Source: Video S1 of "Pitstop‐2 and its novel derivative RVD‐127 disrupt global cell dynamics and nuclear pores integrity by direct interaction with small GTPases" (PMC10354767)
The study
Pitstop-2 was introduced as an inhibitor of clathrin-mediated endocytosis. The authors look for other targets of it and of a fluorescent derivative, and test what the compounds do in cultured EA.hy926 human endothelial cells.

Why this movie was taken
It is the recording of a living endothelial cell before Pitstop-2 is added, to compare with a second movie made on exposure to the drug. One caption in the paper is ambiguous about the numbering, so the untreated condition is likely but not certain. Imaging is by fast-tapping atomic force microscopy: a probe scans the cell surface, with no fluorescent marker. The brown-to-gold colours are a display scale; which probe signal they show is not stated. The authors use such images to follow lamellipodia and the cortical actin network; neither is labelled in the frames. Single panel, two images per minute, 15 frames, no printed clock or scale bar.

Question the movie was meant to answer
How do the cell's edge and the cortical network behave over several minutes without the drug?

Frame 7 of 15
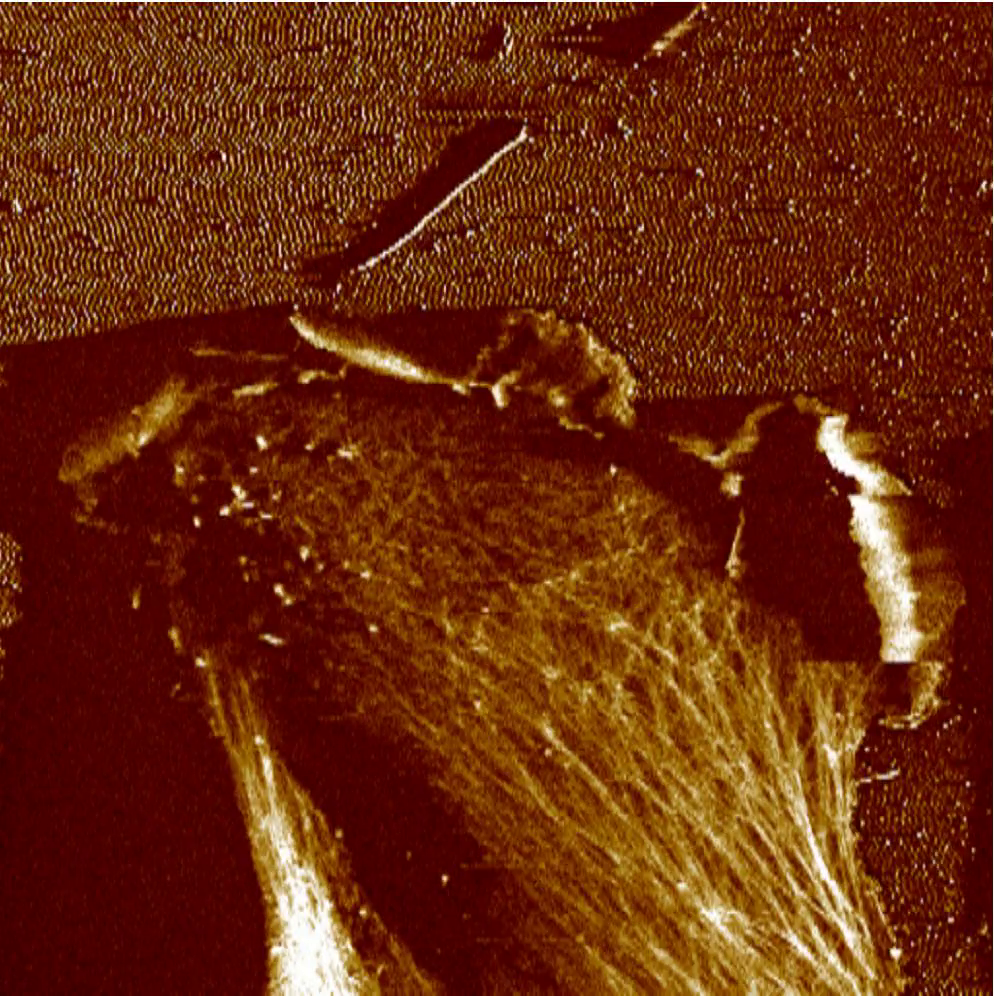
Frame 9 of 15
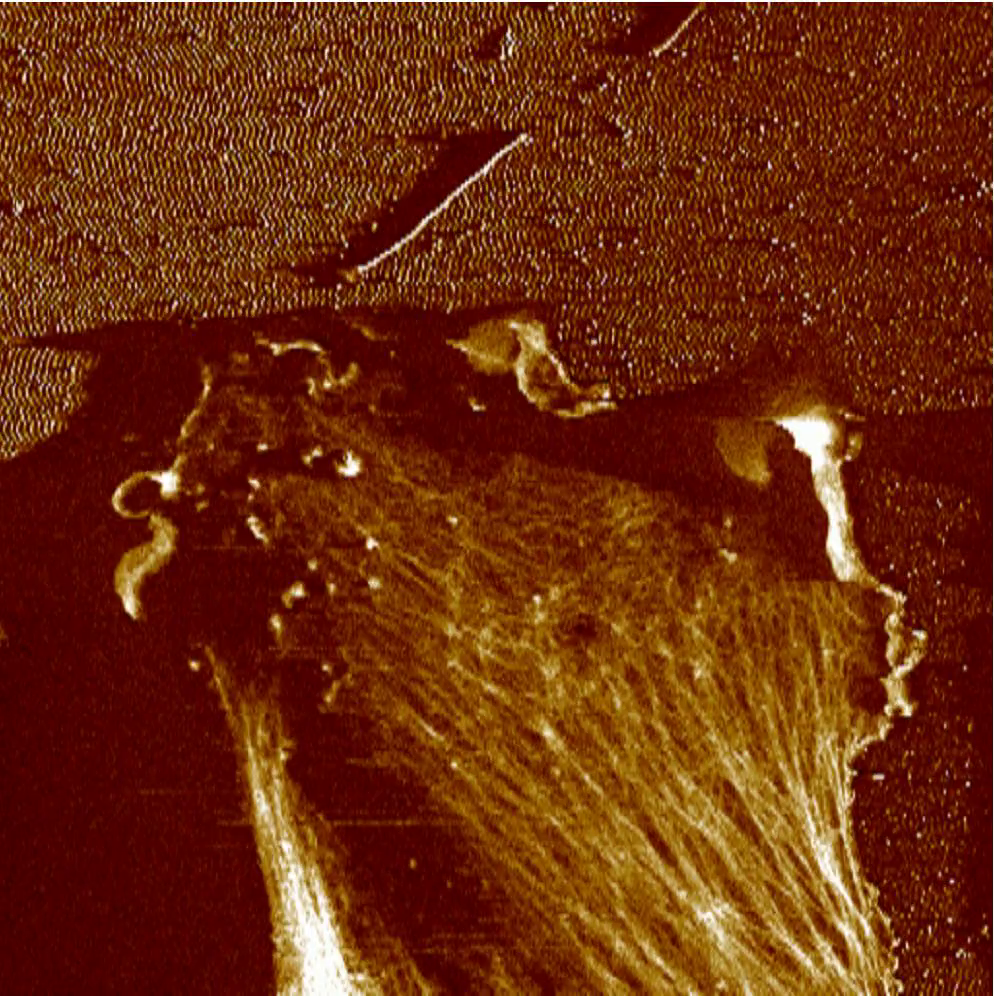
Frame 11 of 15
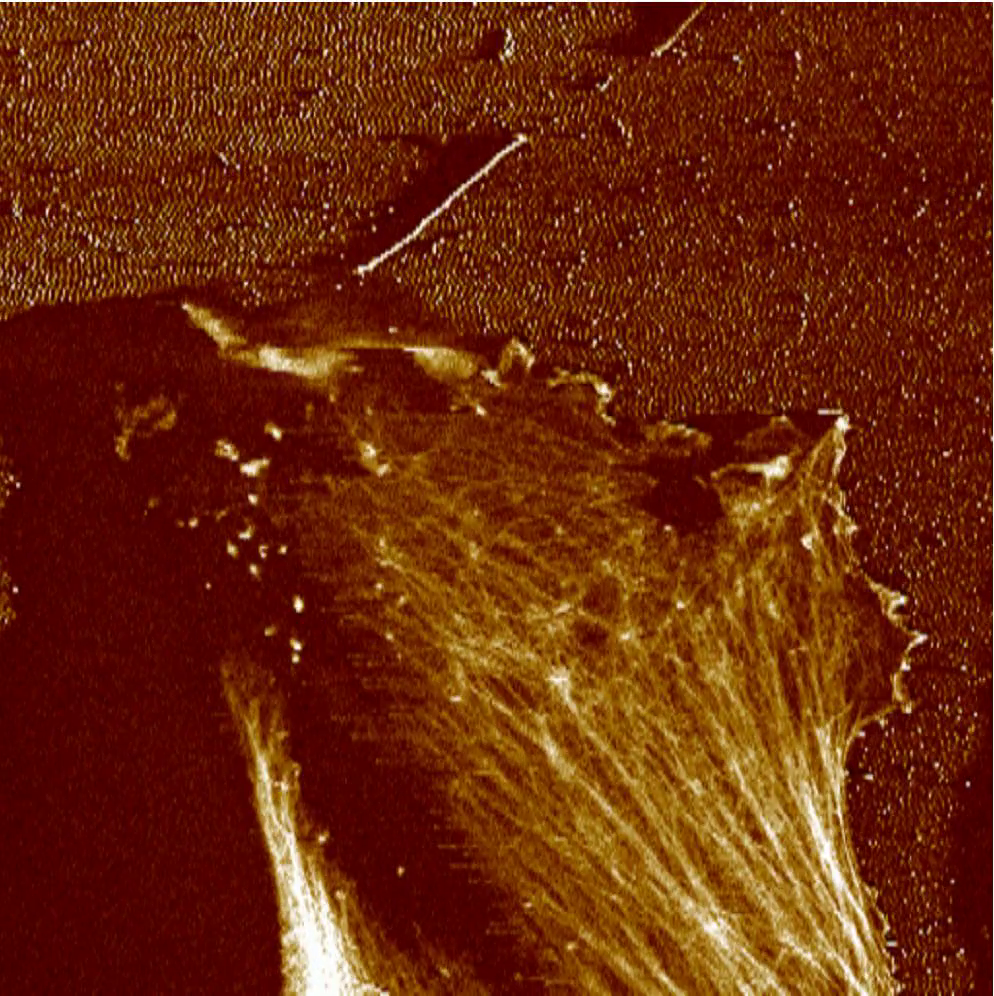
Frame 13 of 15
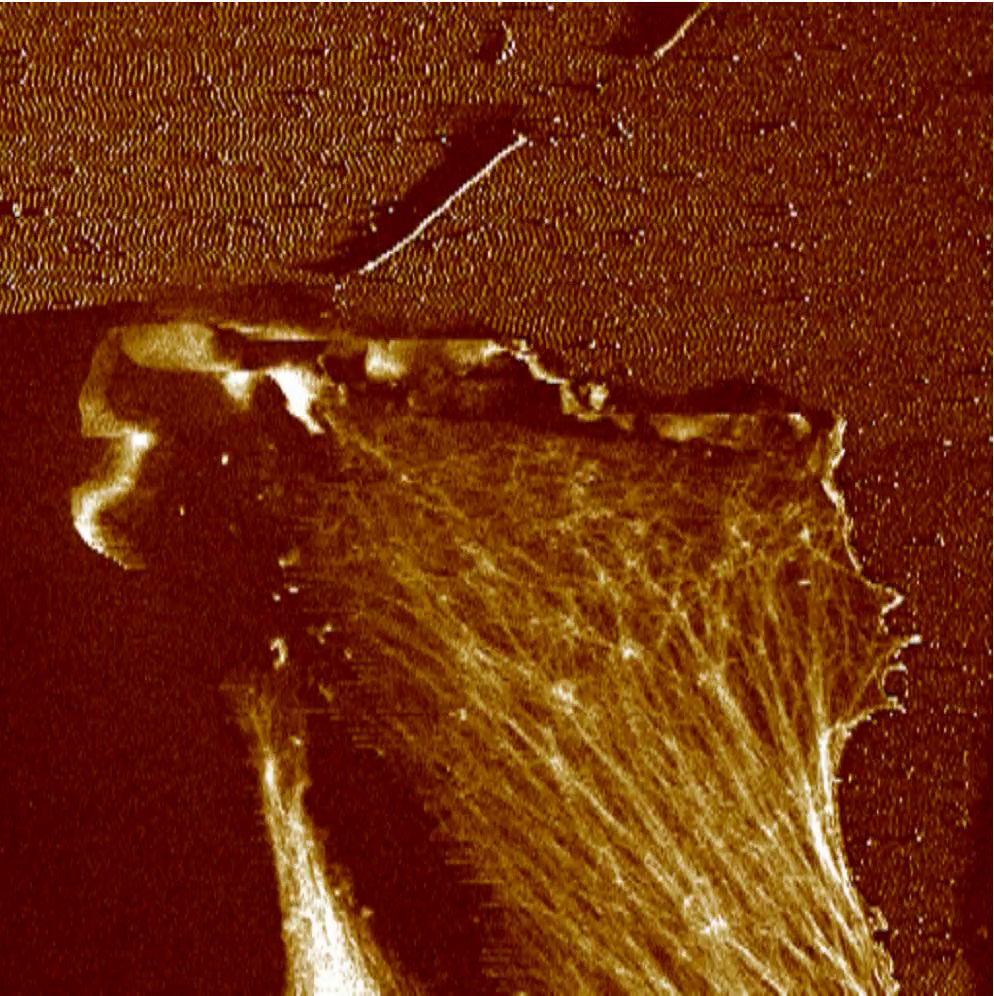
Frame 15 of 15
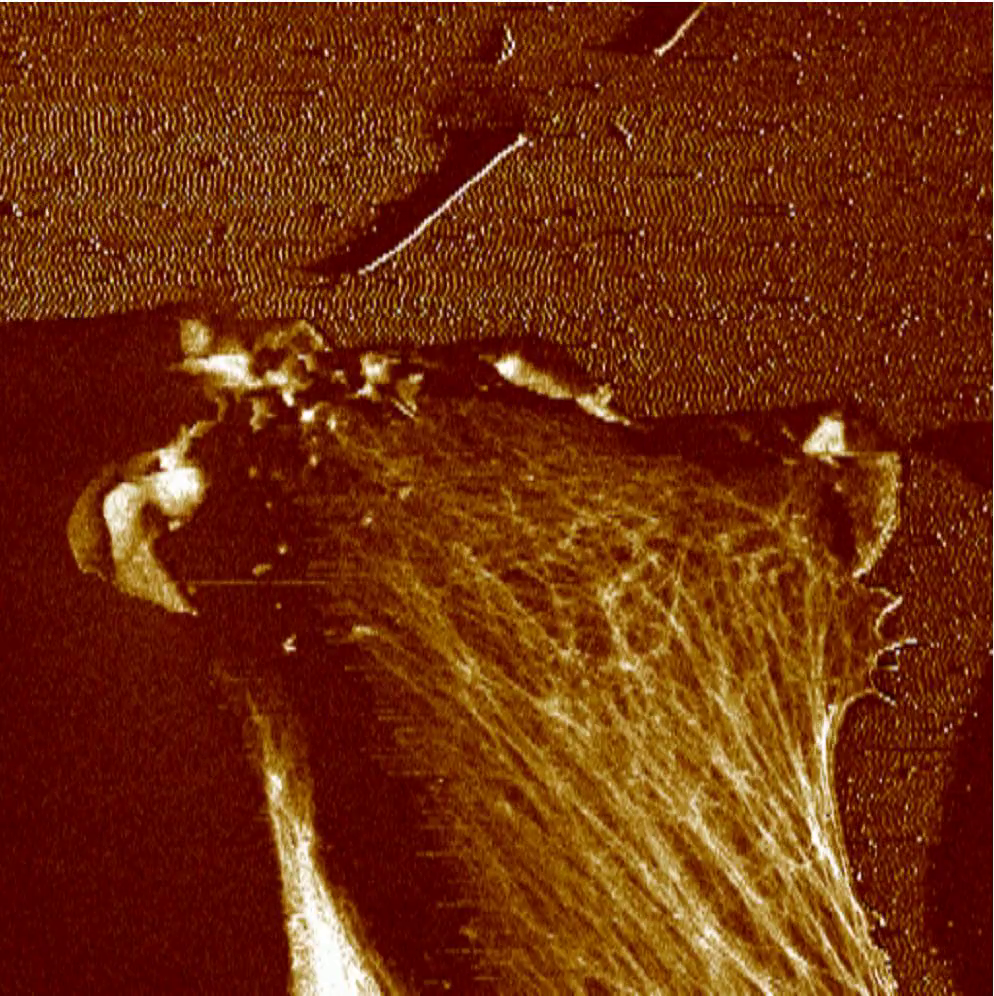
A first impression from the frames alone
The cortical mesh appears to switch from little net motion to sustained rearward flow partway through the untreated recording. Seen: for about the first 4 min the deep mesh makes little steady progress. It then slides toward the cell body as one sheet, by about 1 to 1.5% of the field's height per minute, while the strand beyond the front stays put, so stage drift is a poor explanation. The change comes at about the time the thick ridge at the corner opposite the strand shrinks and collapses (frames 8 to 10). Established: actomyosin networks flow rearward when myosin pulls and coupling to adhesions is weak. Inference: loss of a protrusive, adhering corner may have released the front end of the network, or contractility may have risen. Either way the baseline is not steady, which matters when the drug movie is judged against it.

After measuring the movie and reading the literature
Untreated cell's cortical mesh speeds up mid-recording
In the one cell recorded before the drug, the fibre mesh under the surface first shears with little net rearward motion, then from about frame 8 or 9 slides toward the cell body while the glass stays still; whether this is a true switch or a slow fluctuation cannot be told from one recording.

A crawling cell's actin network usually slides rearward, at a speed set by how hard it is pulled and pushed and how firmly it grips the substrate. The first reader saw sustained sliding begin partway through an untreated recording. In this one cell (1 of 1) the net change is there. A sharp switch, a resting start and motion as one sheet are not established or are wrong.

The test that limits the claim comes first. With the autocorrelation seen in the data, a slowly wandering flow produces so good a step in about 12% of simulations, and a ramp fits as well as a step. No second untreated AFM cell exists.

What is seen is firm as measurement. The strand and substrate stay put. The mesh moves rearward by 1.6 px per frame in the first eight pairs and 5.4 px in the last six. Imposed shifts are recovered at realistic noise, and tracked points move about 7 px rearward in the first half against 37 px in the second.

The early mesh was busy. Its left flank flowed rearward, then briefly reversed, while its right side moved frontward. Later the left goes about 50 px and the right edge about 2 px. The change is a net translation along the fibres added to a lasting shear.

Ordinary unsteady retrograde flow is the best explanation. The nearest paper opened describes flow that rises as a protrusion collapses, over cycles of about ten minutes; adhesions are also known to slow flow. What remains new is only the setting: a deep mesh seen by AFM in one endothelial cell. Cause is untested. The corner ridge does vanish around frames 10 to 11, but it was already small at frames 5 to 6 without sustained flow, and its relation to flow weakens after detrending. Stronger contraction is not seen inside the field, and the right edge retreated no faster later. Substrate contrast changes near frame 10, so an imaging change is not fully excluded.

In the drug movie of the same cell the mesh slows from 6 px to about zero by pair 4, and the tracker still recovers shifts there. Some motion returns as the mesh fades.

For users of the paper, Figure 3a prints one frame per minute for S1 where the caption says two, and calls the condition DMSO. Mesh flow is not reported in the text or figures examined. Deciding tests are several untreated cells followed for 30 minutes with actin, myosin and adhesion markers.

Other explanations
1. Higher contractility as trigger (about 25%). For: flow along fibres. Against: shortening along the fibres is not stronger late (-1.7% early, -1.2% late per frame); the concave right edge at y=800 retreated about 23 px in frames 3-9 and 17 px in 9-15, so it did not speed up with the flow. The pull could lie outside the field: untested.
2. Movement of the cell body or rear (15%). For: the added motion is fairly uniform. Against: the left bundle has about -3 px net vertical motion over 15 frames. Body out of view.
3. Imaging change or probe drag (10%). For: left substrate texture contrast falls from about 36 at frame 9 to 29 at frame 11, close to the change. Against: zero flow in S2 pairs 4-10 with the tracker shown to work; substrate does not shift. Settings are not reported per frame, so it is not excluded.
4. Unequal frame intervals (5%). Could scale late motion but not reverse direction on the right; the printed clock is inconsistent.
5. Stage drift or tracking error (under 3%): checks.

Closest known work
PMC3914813 (opened, passages), nearest: model fitted to published PtK1 epithelial data; retrograde flow rises before retraction ends, cycle about 10 min. Same: flow speed changes with collapse of a protrusion over minutes. Differs: epithelial cells and optical data near the edge. New here: a deep mesh, by AFM, in one endothelial cell.
PMC2535565 (opened, passages): new adhesions set the change from fast to slow flow, slow flow 0.5 um/min. Same: speed range on an assumed scale. Differs: a spatial transition in spreading fibroblasts.
PMC4713067 (opened, passages): Rac1 inhibition lowers retrograde flow from 0.08 to 0.05 um/s in growth cones. Bears on S2; slowing, not arrest, and another cell and drug.
PMC11465173 (opened by keyword): AFM of filaments in living cells; no flow passage returned.
Abstracts only: PMC9000090, PMC10733299, PMC3410878.

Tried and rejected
A sharp switch: not separable from a ramp or from autocorrelated fluctuation. One-sheet motion: rejected. Increase of local contraction: not seen. Right-edge retreat speeding up with the flow: not seen. Break in sideways motion: p = 0.74; sideways sway reaches 6 px per frame. Pure rotation: the early fit is mainly strain. Ridge as cause: weak after detrending. Front-edge position: too noisy. S2 pair 1: one substrate reference shifted by -3 px, and pairs 11-13 gave -1, -1.5 and 6.5 px with poorer matches and an unreliable recovery at pair 13. S2 timing: Fig. 3a prints 1 and 1.5 min on images resembling late frames (about 7 and 14), so time to arrest cannot be given. DIC S3: mesh not resolved. A check gave no output and was replaced by a check.

